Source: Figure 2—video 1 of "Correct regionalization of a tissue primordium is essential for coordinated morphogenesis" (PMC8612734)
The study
The authors film the salivary gland placode, a flat patch of epithelium whose cells invaginate through a pit to form a tube. They segment and track the cells to measure cell shape, myosin and cell behaviour, in wild-type and mutant embryos.

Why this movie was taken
It is an example of the wild-type (control) recordings used to measure myosin II. Left: SqhGFP, labelling the myosin II regulatory light chain, shown with inverted contrast (darker = more signal). Right: segmented, tracked placode cells, coloured by calculated average apical-medial myosin II intensity, meaning signal inside the cell outline with the junctions excluded. No colour key is shown; red is presumably high and green to cyan low. Confocal projection of the apical surface; the paper's panels have anterior left and dorsal up. The clock is min:s, from -7:30 to 56:15; zero is the frame just before the first sign of invagination. Scale bar 20 µm.

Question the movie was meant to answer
Where in the placode is apical-medial myosin II found, and does its level or distribution change over time?

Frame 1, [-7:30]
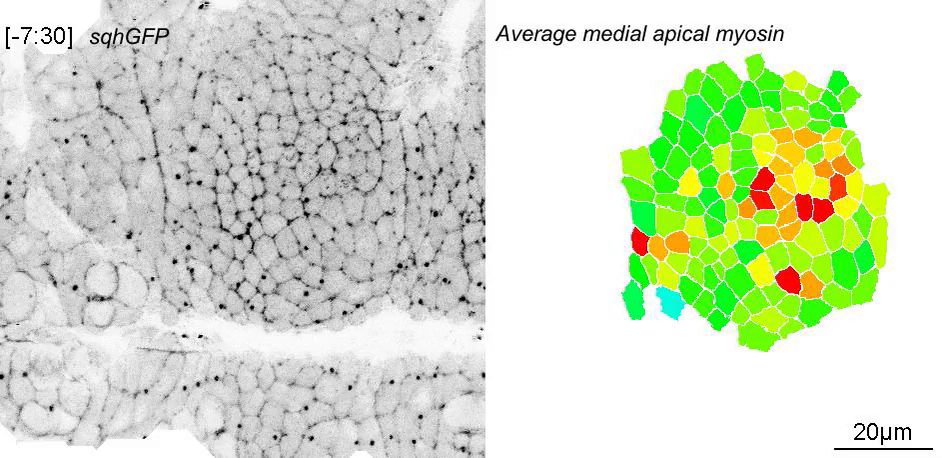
The salivary gland placode is a flat epithelial disc of roughly a hundred cells, one on each side of the embryo's ventral midline, that internalises through a pit to become a tube. Myosin II works here in distinct pools. From other work, an apical-medial actomyosin network pulls on the junctions in pulses and shrinks the apex, turning columnar cells into wedges. Junctional myosin tensions cell contacts and helps neighbours rearrange, and a supracellular cable encircles the placode. The pit normally forms off-centre, at the dorsal-posterior corner. This wild-type recording asks whether medial myosin anticipates that position and how it changes as cells go in.

Seven and a half minutes before invagination, the sheet still looks flat, with cell apices outlined across the placode and no pit. SqhGFP lies mostly at junctions and vertices, but several dorsal-posterior cells carry speckles inside their outlines. The map agrees: most cells with raised medial myosin cluster in the dorsal-posterior half, while anterior-dorsal cells are low. The contractile machinery is therefore already biased toward the expected pit site before the tissue bends. Isolated high cells near the anterior and ventral margins may be brief pulses, or may reflect compact SqhGFP dots, possibly division remnants, counted as medial signal.

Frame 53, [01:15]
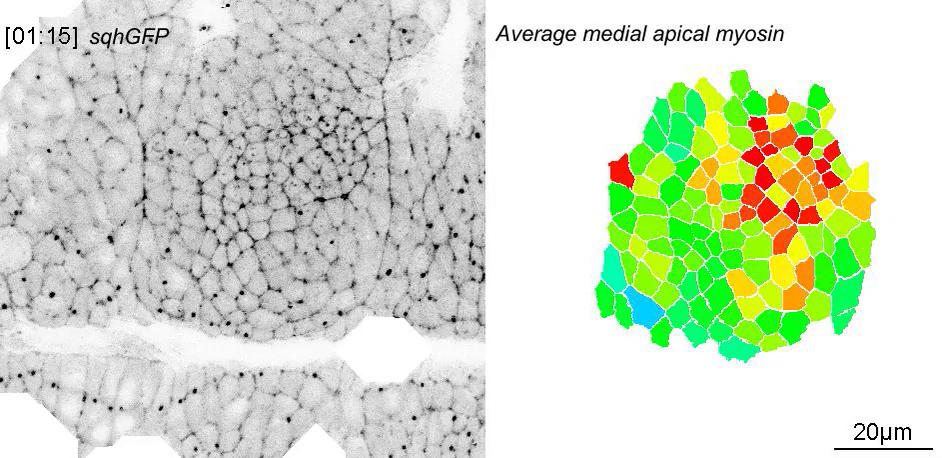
The dorsal-posterior cells built up medial myosin and were already constricting their apices before invagination started. The patch of raised medial SqhGFP became denser and extended dorsally before time zero. The cells that were high at the outset shrank from a median of about 16 to 12 µm² by 0:00, while cells that started low kept their area, so constriction runs ahead of bending. Other work on this placode also found constriction beginning more than 10 min before any curvature (PMC6089598). Which cells score highest keeps changing within the patch. That fits pulsed contraction, with the regional average rising even as single cells fluctuate. Probably local Rho-kinase recruits the motor: in other work apicomedial Rho-kinase accumulates at this site and is needed for medial myosin (PMC5338918). Shrinking an apex could also concentrate existing myosin, and junctional signal may spill inward in small cells, but at -7:30 the high cells were nearly as large as the low ones, so constriction alone does not explain the bias.

Most high anterior-margin cells faded, though one is high again at 01:15, consistent with brief pulses or compact dots. The posterior-ventral group instead stayed raised for most of the interval, so it was not merely a brief pulse. No open pit is evident yet.

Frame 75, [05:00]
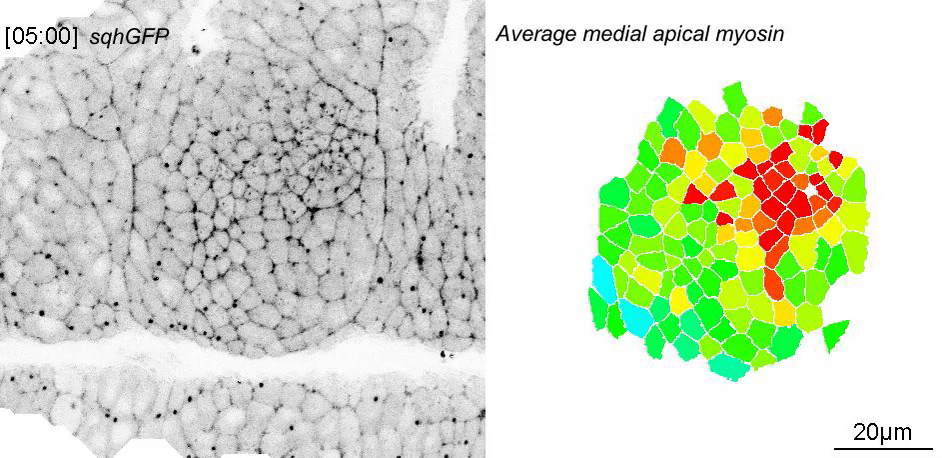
The dorsal-posterior cells are concentrating their medial myosin into one coherent contractile domain, and the first cells are probably starting to leave the surface. Individual cells still fluctuated at 02:30, but from 03:45 the scattered high cells formed a nearly continuous cluster of small apices that persists at 05:00. A small gap opened in the tracked sheet at the cluster's posterior side by 03:45 and remains, with arcs of SqhGFP-lined cells around it. This is probably the nascent pit, where apices became too small or too deep to segment, though tracking failure alone could contribute.

The posterior-ventral group mostly dropped, leaving a short ventral chain of high cells, so activation is narrowing toward the pit there. The high anterior-margin cell also fell by 02:30. A few cells just anterior to the cluster rose; one time point cannot distinguish pulses from spreading recruitment. Many central-anterior cells keep strong junctional SqhGFP but low medial signal, so the two pools are probably regulated separately.

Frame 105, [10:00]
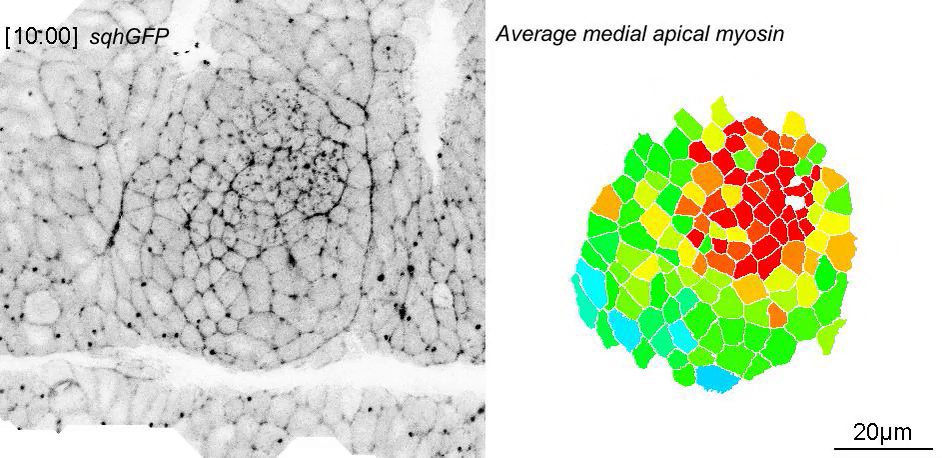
The placode is recruiting more cells into its contractile domain. Raised medial SqhGFP has extended from the pit-side cluster to the dorsal margin and into its anterior neighbours, many with small, speckled apices. Individual cells still fluctuate, and the dorsal extension strengthened mainly from 08:45, but the enlarged patch at 10:00 favours spreading recruitment over the brief-pulse alternative raised earlier. Successive activation would keep supplying constricting cells as the first ones sink. The trigger could be a spreading upstream signal, tension from constricting neighbours, or both.

Junctional myosin is also organising across cells: SqhGFP junctions at the cluster's posterior-ventral edge joined into a strong arc by 07:30–08:45, and stretches of the placode boundary cable intensified. Aligned tension there probably helps hold or bend the tissue around the pit.

Most anterior-ventral cells remain low, and the ventral chain did not persist. The segmentation gap beside the pit is now double, consistent with internalisation, but transient gaps elsewhere at 06:15 show that tracking dropout also occurs.

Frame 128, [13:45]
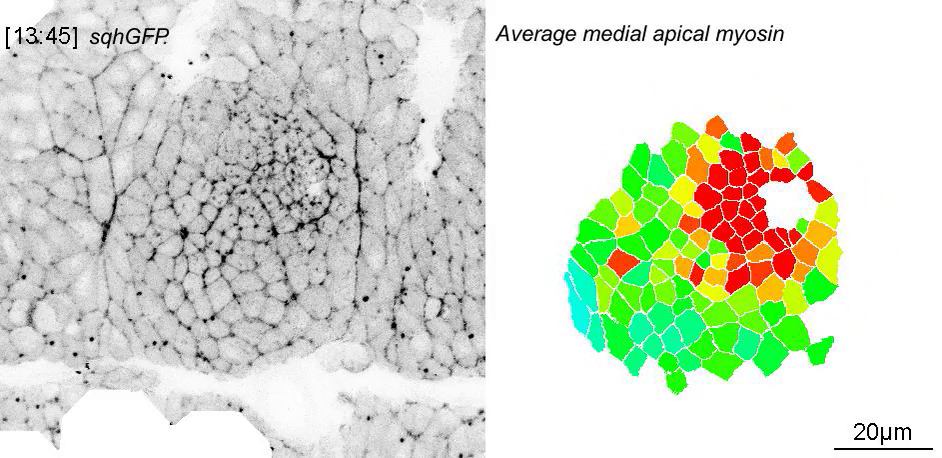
The placode has opened its pit, and cells are now leaving the apical surface at the dorsal-posterior focus. The segmentation gap stayed small at 11:15, then grew steadily through 12:30 and 13:45. SqhGFP now shows a small clear spot ringed by speckled, tiny apices, so the gap does mark the nascent pit. It is larger than that spot, probably because it also includes sunken or very small apices that could not be tracked.

As those cells drop out of the map, their anterior and ventral neighbours keep medial myosin high. The domain loosened at 11:15, became compact by 12:30 and regained a ventral limb by 13:45, so activity still fluctuates while successive cells approach the pit. Cells on its posterior side are fewer and mostly lower, making the supply largely anterior and ventral.

Low-medial central cells have meanwhile strengthened junctional SqhGFP into multicellular lines and dense vertices. These could drive rosette-like rearrangements toward the pit, or reflect tension from its pull; no neighbour exchange is resolved here.

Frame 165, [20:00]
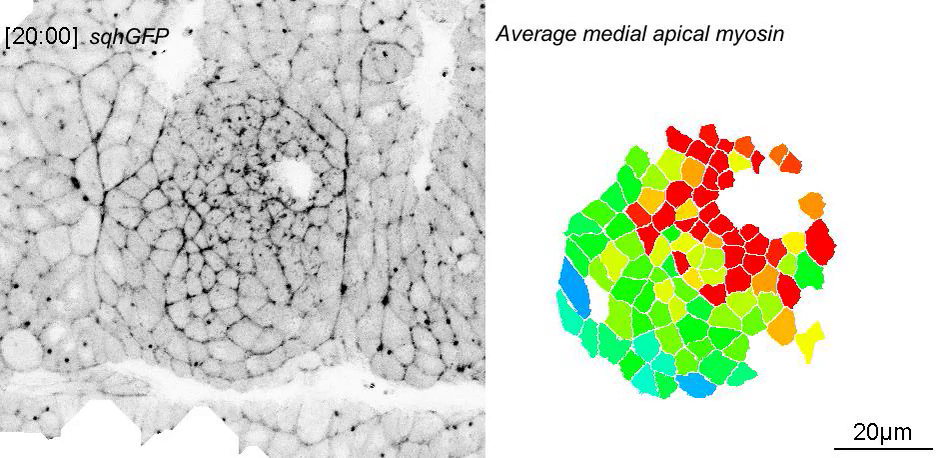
The pit is widening into an open mouth while the placode keeps feeding cells into it. The clear spot in SqhGFP enlarged progressively to roughly 7 µm across. The untracked gap around it also grew, but much of that gap is not empty: tiny, densely speckled apices still lie between the tracked cells and the mouth, too small or steep to follow. The mapped crescent therefore sits a few cells back from the real edge, and contractile myosin continues inward beyond it.

Medial myosin has changed from a compact block anterior to the pit into a crescent around its anterior and ventral sides, largely formed by 17:30. The highest tracked cells are still those nearest the pit although earlier ones have disappeared, so high medial myosin probably marks a stage each cell passes through as it approaches. Their small, speckled apices fit continued constriction. Central cells further out fluctuate at intermediate levels, whereas anterior and ventral margin cells stay low. The high cells at the posterior margin at 20:00 straddle the boundary cable and show few medial speckles, so cable signal counted inside the outline is a likelier cause than a pulse.

The posterior boundary cable stays strong and straight. Laser cuts in other embryos show that this cable is under tension (PMC3562440), so it could resist the inward pull. Central junctional lines persist, without clear neighbour exchange.

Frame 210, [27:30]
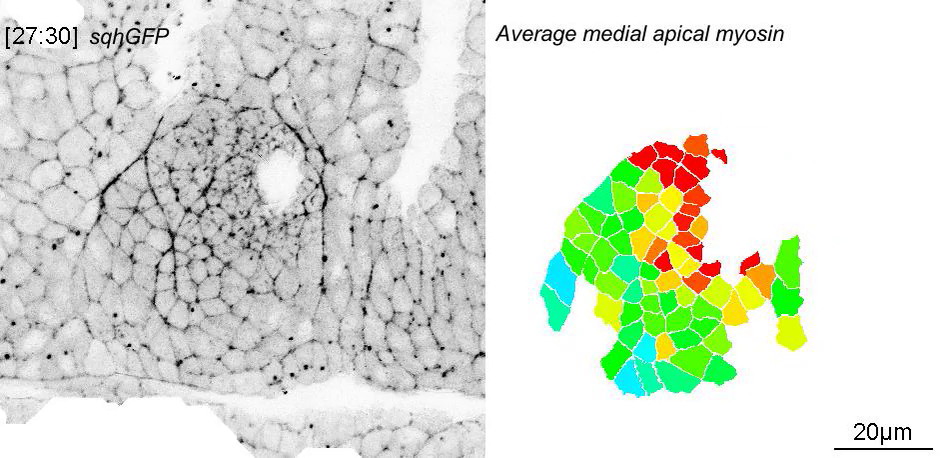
The placode keeps drawing cells into a growing lumen while the tracked part of its contractile domain thins. The pit enlarged steadily to roughly 9 by 12 µm. Raised medial SqhGFP became a narrow band anterior to the pit with a dorsal cluster, while most of the ventral limb broke up between 25:00 and 27:30. The tracked cells nearest the pit remain high as earlier ones disappear, supporting a stage-linked signal. This thinning need not mean that contraction weakened. A belt of tiny, untracked apices fills the space between the band and the mouth, with SqhGFP about as dense as in the high cells, so part of the domain has moved out of the map. Behind the band, an anterior group was high at 23:45, eased at 25:00, rose at 26:15 and partly fell back, resembling repeated pulses. The posterior margin cells that scored high at 20:00 fell within minutes.

The boundary cable bent around the pit's dorsal-posterior side and now lies closer to it, as expected if the tissue between is being internalised; its ventral stretch weakened. Anteriorly, low-medial cells keep strong junctional myosin in long lines converging on dense vertices. In other placodes such short cables draw cells into rosettes that then exchange neighbours (PMC6089598), but exchange remains unresolved here.

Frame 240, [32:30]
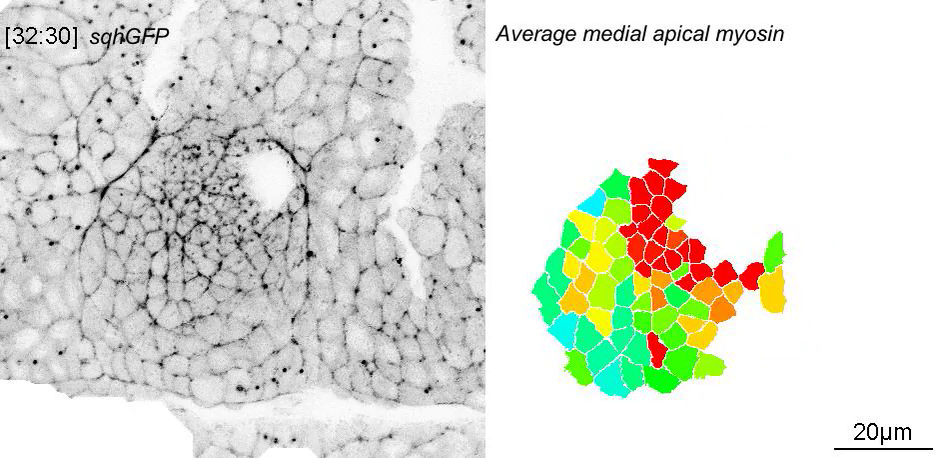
The placode is renewing its contractile domain from cells further from the mouth. Raised medial SqhGFP spread anteriorly and back along the ventral side by 28:45–30:00. It loosened partly at 31:15 and formed a broad, almost continuous crescent of small, speckled cells at 32:30, when about 40% of tracked cells are high against about a quarter at 27:30. The thin band at 27:30 was therefore temporary. The crescent lies several micrometres back from the mouth, and the belt of tiny untracked apices between them is just as rich in SqhGFP, so contractile myosin probably spans the whole approach to the edge. The mouth itself enlarged little, so contraction is probably now feeding cells over its edge more than widening it.

Dorsal-posteriorly, the boundary cable has come to lie almost against the pit. The small cells between them narrowed into slivers by 30:00 and are now hard to resolve, which supports near-complete internalisation on that side and leaves supply mainly anterior and ventral.

The long anterior junctional line broke into shorter segments; rearrangement or myosin turnover could explain this. Isolated anterior high cells at 28:45 and 30:00 faded within minutes, like pulses. More anterior cells now read intermediate, but spreading recruitment there is unproven.

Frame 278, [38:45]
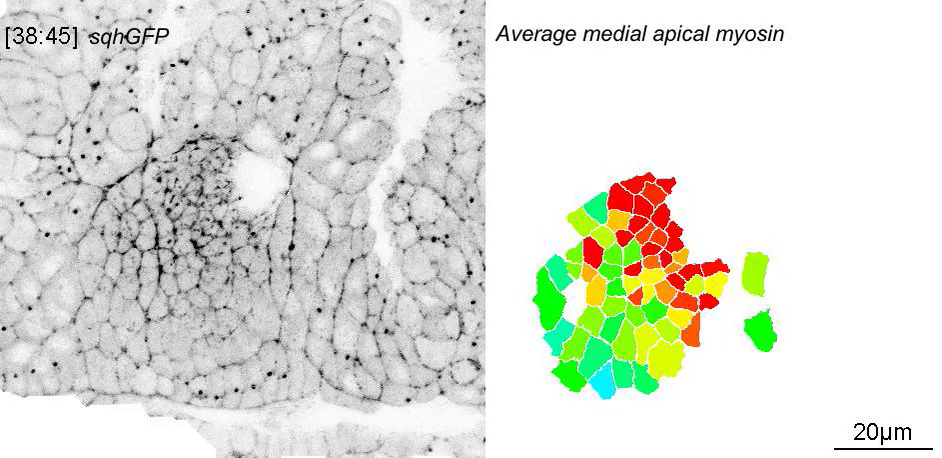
The placode opened its mouth a step wider and then held it while continuing to feed cells inward. The clear opening grew from about 10 by 12 to 13 µm across at 33:45, then stayed near 11–13 µm, while the dorsal edge of the tracked sheet moved ventrally and small, speckled apices crowded the pit's anterior side. After the step, contraction is probably balanced by cells passing over the rim.

Medial SqhGFP formed a compact crescent at 35:00, then split into dorsal and ventral clusters by 36:15 as cells between them fell to intermediate levels. From 37:30 high cells spread anteriorly along the dorsal side, but several weakened again by 38:45, so this could be pulsing or recruitment. Far-anterior and ventral cells stay mostly low.

The boundary cable's arc around the dorsal-posterior pit faded from 33:45. Its posterior end condensed into a dense node at 35:00, then weakened, suggesting local disassembly or sinking out of the imaged layer. Ventral to that, cells on both sides of the remaining cable are elongated dorsoventrally, probably stretched toward the pit. Anterior junctional lines strengthened again between 35:00 and 37:30, favouring myosin turnover over permanent loss.

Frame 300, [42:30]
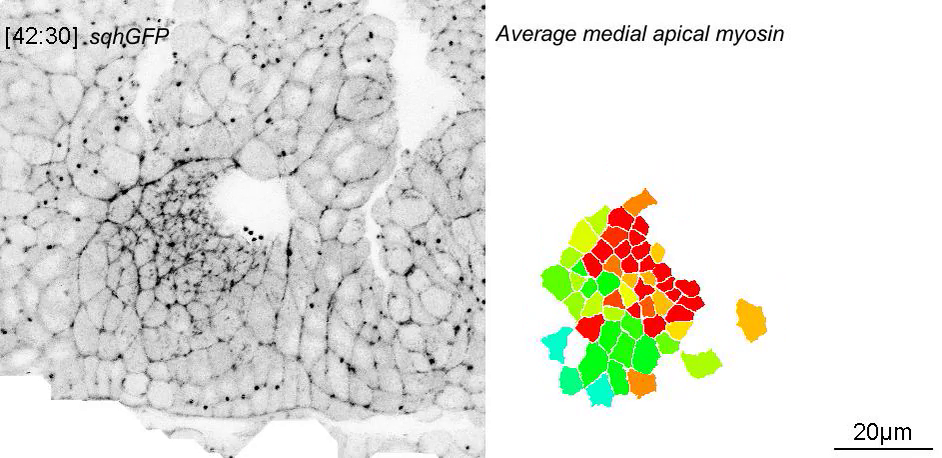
The placode keeps its contractile domain supplied as its tracked area shrinks, and the mouth opens again. The dorsal and ventral clusters of raised medial SqhGFP stayed apart at 40:00, grew toward each other by 41:15, and form a nearly continuous band of small, speckled apices at 42:30. About 28 tracked cells are high throughout, while the tracked total falls from about 65 to 54, so new cells become high roughly as fast as earlier ones drop out. The dorsal part has persisted since 40:00, which favours recruitment over pulsing there. Intermediate cells within the band still fluctuate, and isolated high cells in the low anterior-ventral region could be pulses.

The mouth fluctuated, then widened to about 16 µm at 42:30, mostly anteriorly. Rim cells have probably passed inside or sunk below the imaged layer faster than their neighbours closed in. A fan of narrow, untracked cells on its ventral side points toward the opening, so ventral supply extends beyond the mapped cells.

Along the dorsal margin, the boundary cable has straightened and strengthened, ending in a dense node at the pit edge, consistent with tension. Posterior to that node, a large, pale, rounded cell borders the opening with no cable between them. It could be surrounding epidermis drawn to the edge or a placode cell about to enter.

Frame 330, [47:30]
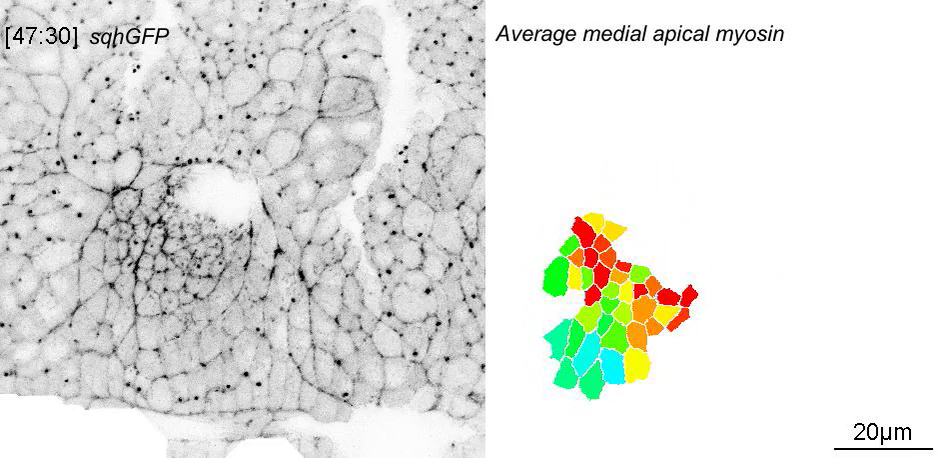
The placode is losing high-myosin cells from its tracked sheet faster than new ones appear, though many of them have not yet gone inside. Tracked high cells fell from about 29 to 18, and the near-continuous band at 42:30 resolved into two parts: an anterior-dorsal group and a smaller ventral group below the mouth. Cells between them fell to low or intermediate levels by 47:30. On the dorsal rim, small, densely speckled apices are still visible between the tracked cells and the mouth, so their loss from the map is partly tracking failure as they become tiny and steep. Anterior-ventral cells stayed low or dropped further, so recruitment has not reached them.

The mouth narrowed at 43:45, widened to about 17 µm at 46:15 and is about 16 µm at 47:30.

The large pale cell at the dorsal-posterior edge lay on the pit side of the dorsal cable by 45:00 and was almost gone by 47:30, so it was either internalising tissue or was pulled over the rim. The opening now abuts that cable, which has thinned to a row of dots, consistent with lower tension or myosin turnover. Dorsoventral junctional lines anterior to the pit strengthened again, fitting renewed myosin recruitment there.

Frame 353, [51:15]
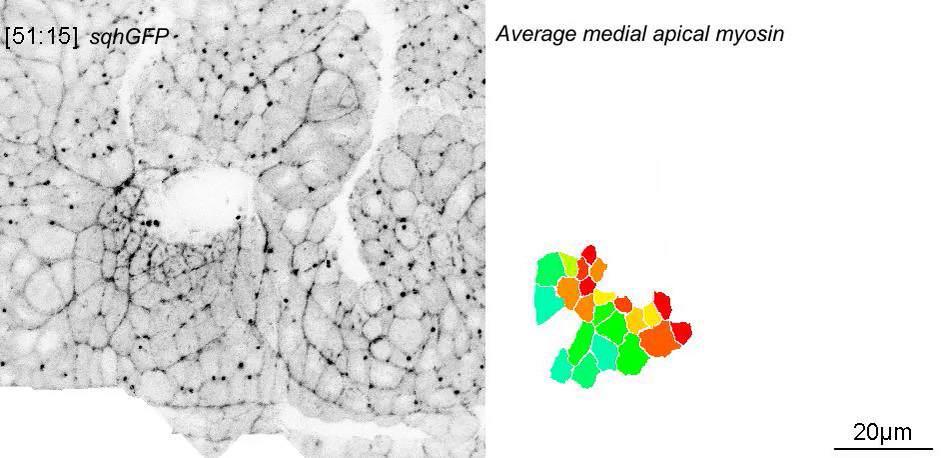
The placode's tracked contractile cells are dwindling, but the tissue around the mouth is still supplied with small, myosin-rich apices. Tracked cells fell from about 40 to 23 since 47:30. Many of the missing ones were lost to segmentation rather than to the tube: speckled apices remain visible between the map and the mouth, and a fan of narrow cells still reaches the opening ventrally and posteriorly, outside the map.

The mouth changed little until 50:00, then appeared about 22 µm wide at 51:15, mostly by clearing anteriorly, where small, speckled dorsal-anterior apices disappeared. So large a jump within 75 s could mean that this rim dropped below the imaged layer, not that all its cells entered at once.

High medial SqhGFP is still concentrated on the mouth side of the map. Its ventral part rose at 50:00, then split again into an anterior group and one below the mouth. One relatively large ventral cell was high at 50:00 and remained fairly high, suggesting that myosin can rise before strong constriction, although nearby junctional signal may contribute. Ventral cells further out have large apices and stay low, without clear recruitment.

The dorsal cable re-formed by 48:45–50:00, then weakened again, while its anterior node persisted. This fits fluctuating tension or myosin turnover rather than final disassembly.

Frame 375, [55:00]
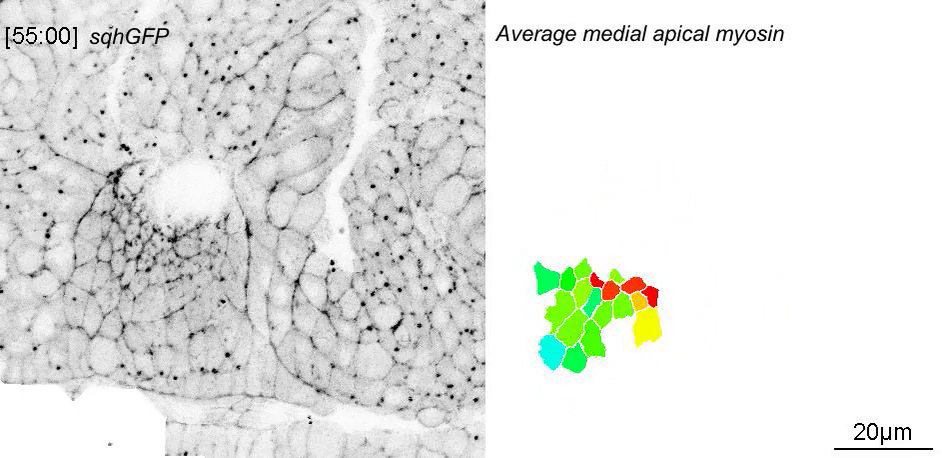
The placode is keeping a contractile belt around the anterior and ventral sides of the mouth, although only part of it can still be tracked. In the map, the dorsal-anterior group lost its high medial SqhGFP by 52:30, while the ventral group persisted, broadened at 53:45 and became a short row of high cells below the mouth at 55:00. The dorsal-anterior side did not fall quiet, however: densely speckled small apices are visible there at 52:30 and 55:00 but are not tracked, so the apparent shift of activity to the ventral side is largely a change in which cells were followed. Tracked cells just behind the high row rose only from low to intermediate, too little to show recruitment.

The mouth narrowed to about 16 µm, reopened to 22 µm at 53:45 and returned to about 17 by 14 µm. Speckled anterior apices vanished and came back with it within single 75 s steps. They therefore probably dipped below the imaged layer and returned, rather than being lost and replaced; real widening and closing may contribute.

Along the placode's posterior side, junctional SqhGFP joined into a stronger, nearly continuous cable running ventrally from the rim, probably under tension.

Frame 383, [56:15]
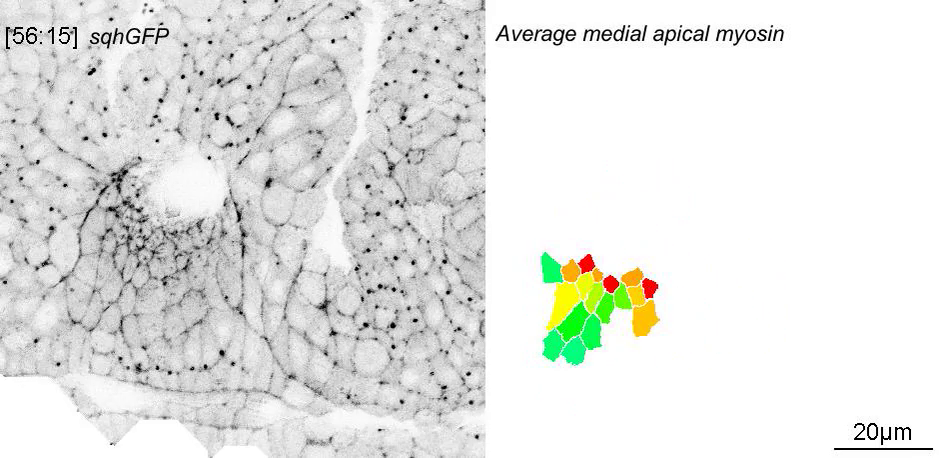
The placode is still running its contractile belt as the recording ends, with invagination incomplete. High medial SqhGFP now reaches anteriorly again along the ventral side of the mouth: several anterior tracked cells rose from low or intermediate while most of the ventral row stayed raised. Speckled, small apices, mostly untracked, fill the space between these cells and the opening and continue around its anterior side. A few tracked cells behind the anterior row, and the larger ventral cell, rose more modestly. This could be recruitment of the next row or a shared pulse, and one interval cannot separate them. Cells further ventrally remain large and low.

The mouth barely changed, and the posterior cable still runs strong and nearly straight from the rim, probably under tension.

Across the movie, medial myosin was biased to the future pit before bending, then stayed highest near the mouth as its cells were replaced. Following single cells supports a stage passed through on approach: among those that dropped out near the mouth, about a fifth were high half an hour earlier, half at 15 min and four-fifths in the last few minutes, while their apices shrank from about 19 to 12 µm². Fluctuations are superimposed on this rise.

